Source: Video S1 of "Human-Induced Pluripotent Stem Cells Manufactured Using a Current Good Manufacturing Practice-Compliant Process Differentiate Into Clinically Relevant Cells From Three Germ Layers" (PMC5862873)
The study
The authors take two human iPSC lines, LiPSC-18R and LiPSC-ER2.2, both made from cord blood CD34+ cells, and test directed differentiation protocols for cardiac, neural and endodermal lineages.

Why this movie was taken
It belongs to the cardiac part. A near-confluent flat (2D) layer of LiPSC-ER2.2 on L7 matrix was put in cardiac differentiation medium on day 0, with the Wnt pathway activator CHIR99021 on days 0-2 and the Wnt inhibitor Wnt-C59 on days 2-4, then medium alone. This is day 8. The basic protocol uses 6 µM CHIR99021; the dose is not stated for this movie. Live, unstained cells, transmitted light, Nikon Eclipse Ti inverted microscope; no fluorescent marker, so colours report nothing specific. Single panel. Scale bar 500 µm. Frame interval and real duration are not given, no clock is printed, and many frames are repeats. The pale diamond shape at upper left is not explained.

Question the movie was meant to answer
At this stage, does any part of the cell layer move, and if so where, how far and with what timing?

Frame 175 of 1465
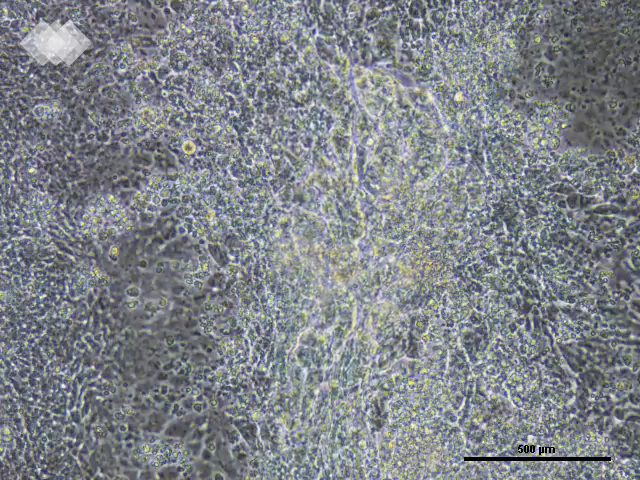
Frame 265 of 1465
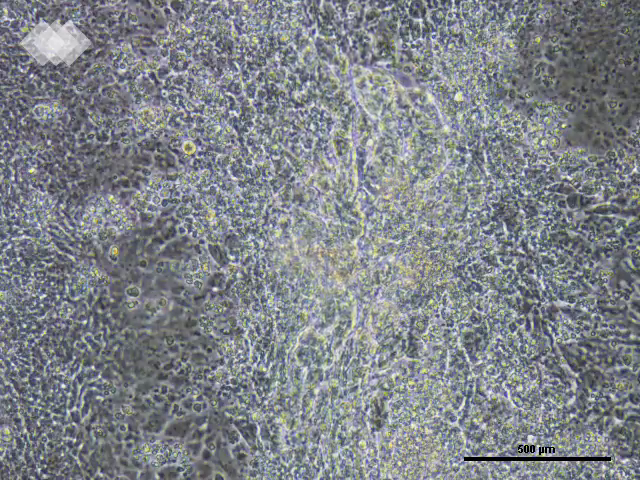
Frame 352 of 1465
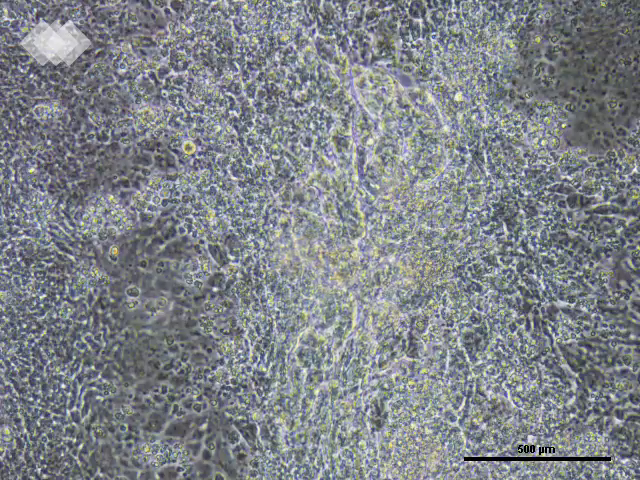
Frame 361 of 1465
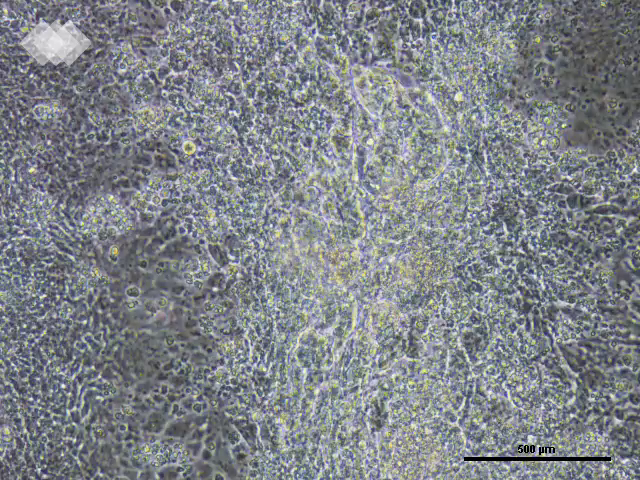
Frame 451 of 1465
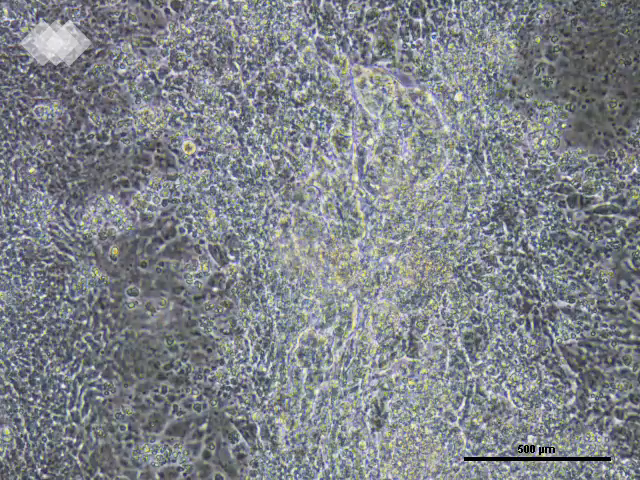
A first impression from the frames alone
The arch patch is back at rest well before the beat it fails to follow. The arch is within 1 µm of rest by about frame 211, yet misses the main contraction that starts near frame 253, about 40 frames later. Other skipped beats also arrive after long rests. A simple mechanical refractory explanation therefore looks weak: the patch would have to stay inexcitable long after it has relaxed. If playback were near real time at an ordinary video rate, the beat interval would be several seconds, which is long compared with usual cardiomyocyte refractory periods; that timing is an assumption. Alternatives are a slow oscillator captured every second cycle, weak junctional current that needs a slowly depolarising target, or prolonged recovery after repolarisation.

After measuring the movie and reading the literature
Relaxed heart-cell patch ignores every other beat
In one movie, a small patch of newly made human heart cells contracts only after every second beat of the main strip beside it, although it has almost fully relaxed before each beat it misses; the electrical reason was not measured.

What could not be tested comes first: there is no voltage, calcium or stimulation record and no clock, so the cause of the missed beats stays open.

What is seen is clear. In this day-8 sheet the main strip pulls by about 6.5 µm every 121 ± 4 file frames. A hub at its top and a patch under the arch form a second contracting piece. The patch moves by 2.8-3.1 µm after 6 of 6 even-numbered main beats and by at most 0.11 µm after 5 of 5 odd-numbered ones. The first reader's frames hold: the patch is at 0.6 µm at frame 211 and misses the beat that begins at 251. All five misses come 36-49 frames after it falls below 1 µm, although before beat 5 a 0.31 µm tail remains. Independently coded key frames show the same.

So the patch does not miss because it is still contracting. Whether it is still refractory is another matter, because relaxation is not membrane recovery. Missed beats begin 87-100 frames after the patch last fired; with the shortest transmission delay, the signal would arrive at 109-122 frames. The strip itself is never tested at intervals shorter than 114, so its own rhythm does not prove that the patch should have been ready.

I favour, at about 45%, a weak electrical link that passes only every second beat. When the patch follows, it lags by 22-48 frames, and long lags near failure are known in poorly coupled cell pairs (PMC12740972). Against this, 4 of 6 lags lie within 22-26, so variability rests on beats 4 and 12, and the longest lag is the last.

A slower pacemaker in the patch remains a serious rival (about 30%). Patch intervals do not track the strip's (r = -0.02, n = 5). Video S2, same line at day 14, has two neighbouring regions that run unlocked (phases 0.41, 0.69, 0.93, 0.17). In S1 the phase is concentrated (0.90, n = 6), but a free oscillator within 5-25% of half the main rate would look as tight in 6-28% of simulated runs. S4 is coherent; S3, S5 and S6 cannot test the point: 0 of 5 other movies repeat it.

The passages found in the paper call these areas 'synchronized'; none of the figures showing this experiment plots beating. The nearest known result, iPSC tissue following rabbit heart at 2:1 or more with variable delay (PMC12477673), makes this a new setting for a known behaviour. Stimulating the patch directly, or imaging its voltage, would decide.

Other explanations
1. Separate slow pacemaker in the patch, loosely captured or by chance near half the main rate: about 30%. For: S2 of the same line has two regions at different rates (intervals 327-345 against 406-441 frames; phases 0.41, 0.69, 0.93, 0.17, resultant 0.05); patch intervals independent of main (r = -0.02); latest delay longest. Against: S1 phase concentration is 0.90 on one main cycle, n = 6. Simulated free oscillators keep as narrow a delay span in 28%, 14% or 6% of runs if their period is allowed within 5%, 10% or 25% of two main beats. The earlier 0.2-0.3% used a much wider period range and a window chosen after the fact, so it overstates the case. Delay order shows no significant drift (von Neumann ratio 1.55, permutation p = 0.20, n = 6), but n is too small to exclude it.

2. Plain or prolonged refractoriness of the patch: about 17%. For: the missed signal would reach it only 109-122 frames after its last onset, and main recovery is never tested at 87-100 frames (shortest main interval 114), so the comparison with the strip is weaker than it looks. Against: the patch's contraction is no longer than the strip's, and it would have to stay inexcitable for about twice that. A plain fixed refractory clock predicts near-constant delay, which 4 of 6 beats fit and 2 do not.

3. Mechanical triggering by the strip's pull: about 5%. For: the hub is dragged in every beat. Against: the drag also occurs in missed beats, so a recovery rule is still needed.

4. Compression or repeated frames: under 3%. Key frames show the same presence and absence.

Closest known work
Nearest: PMC12477673 (opened by keyword): human iPSC heart tissues implanted in rabbit heart entrain intermittently at 2:1 to 4:1, with delays jumping from about 97 to 172 ms, slow drift when uncoupled, and a Wenckebach-like case. Same: iPSC tissue following every second beat of a neighbour with long variable delay, and the coupled-or-independent question. Differs: rabbit host, calcium and ECG recording, no functional gap junctions. New here is only the setting: two regions of one unstained flat day-8 culture, measured by motion.

PMC12740972 (opened by keyword): review of ventricular cell pairs; delay grows with junctional resistance until block, with subthreshold depolarisation in the follower. Proposed mechanism; adult cells.

PMC3123623 (opened by keyword): cardiomyocytes joined by fibroblasts conduct with added delay; no 2:1 in the passages read.

PMC5644204 (opened; no relevant passage) and PMC4710702 (opened; only embryoid body beat rate) do not test it. PMC8178324 (not opened; abstract): synchronisation of beat intervals in clusters.

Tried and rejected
Compression hiding small patch beats: rejected by key frames. Drift or focus: control region shifts by at most about 0.4 px with no beat pattern. Passive drag: the patch peaks when main has largely relaxed and is still at main's peak in missed beats. Beat-4 delay as an effect of the f400 jump: onset precedes the jump.

Tried and not decisive: Wenckebach-type lengthening (recovery time nearly constant, 211-218 frames); serial drift of delay (p = 0.20, n = 6); free-oscillator simulation (6-28% depending on allowed period); entry point by activation map (limited by 6-frame step); conversion to seconds (no clock).

Withdrawn from my first draft: that delays are unstable in general (4 of 6 are not), and that the strip's 114-frame recovery shows the patch should have been ready.

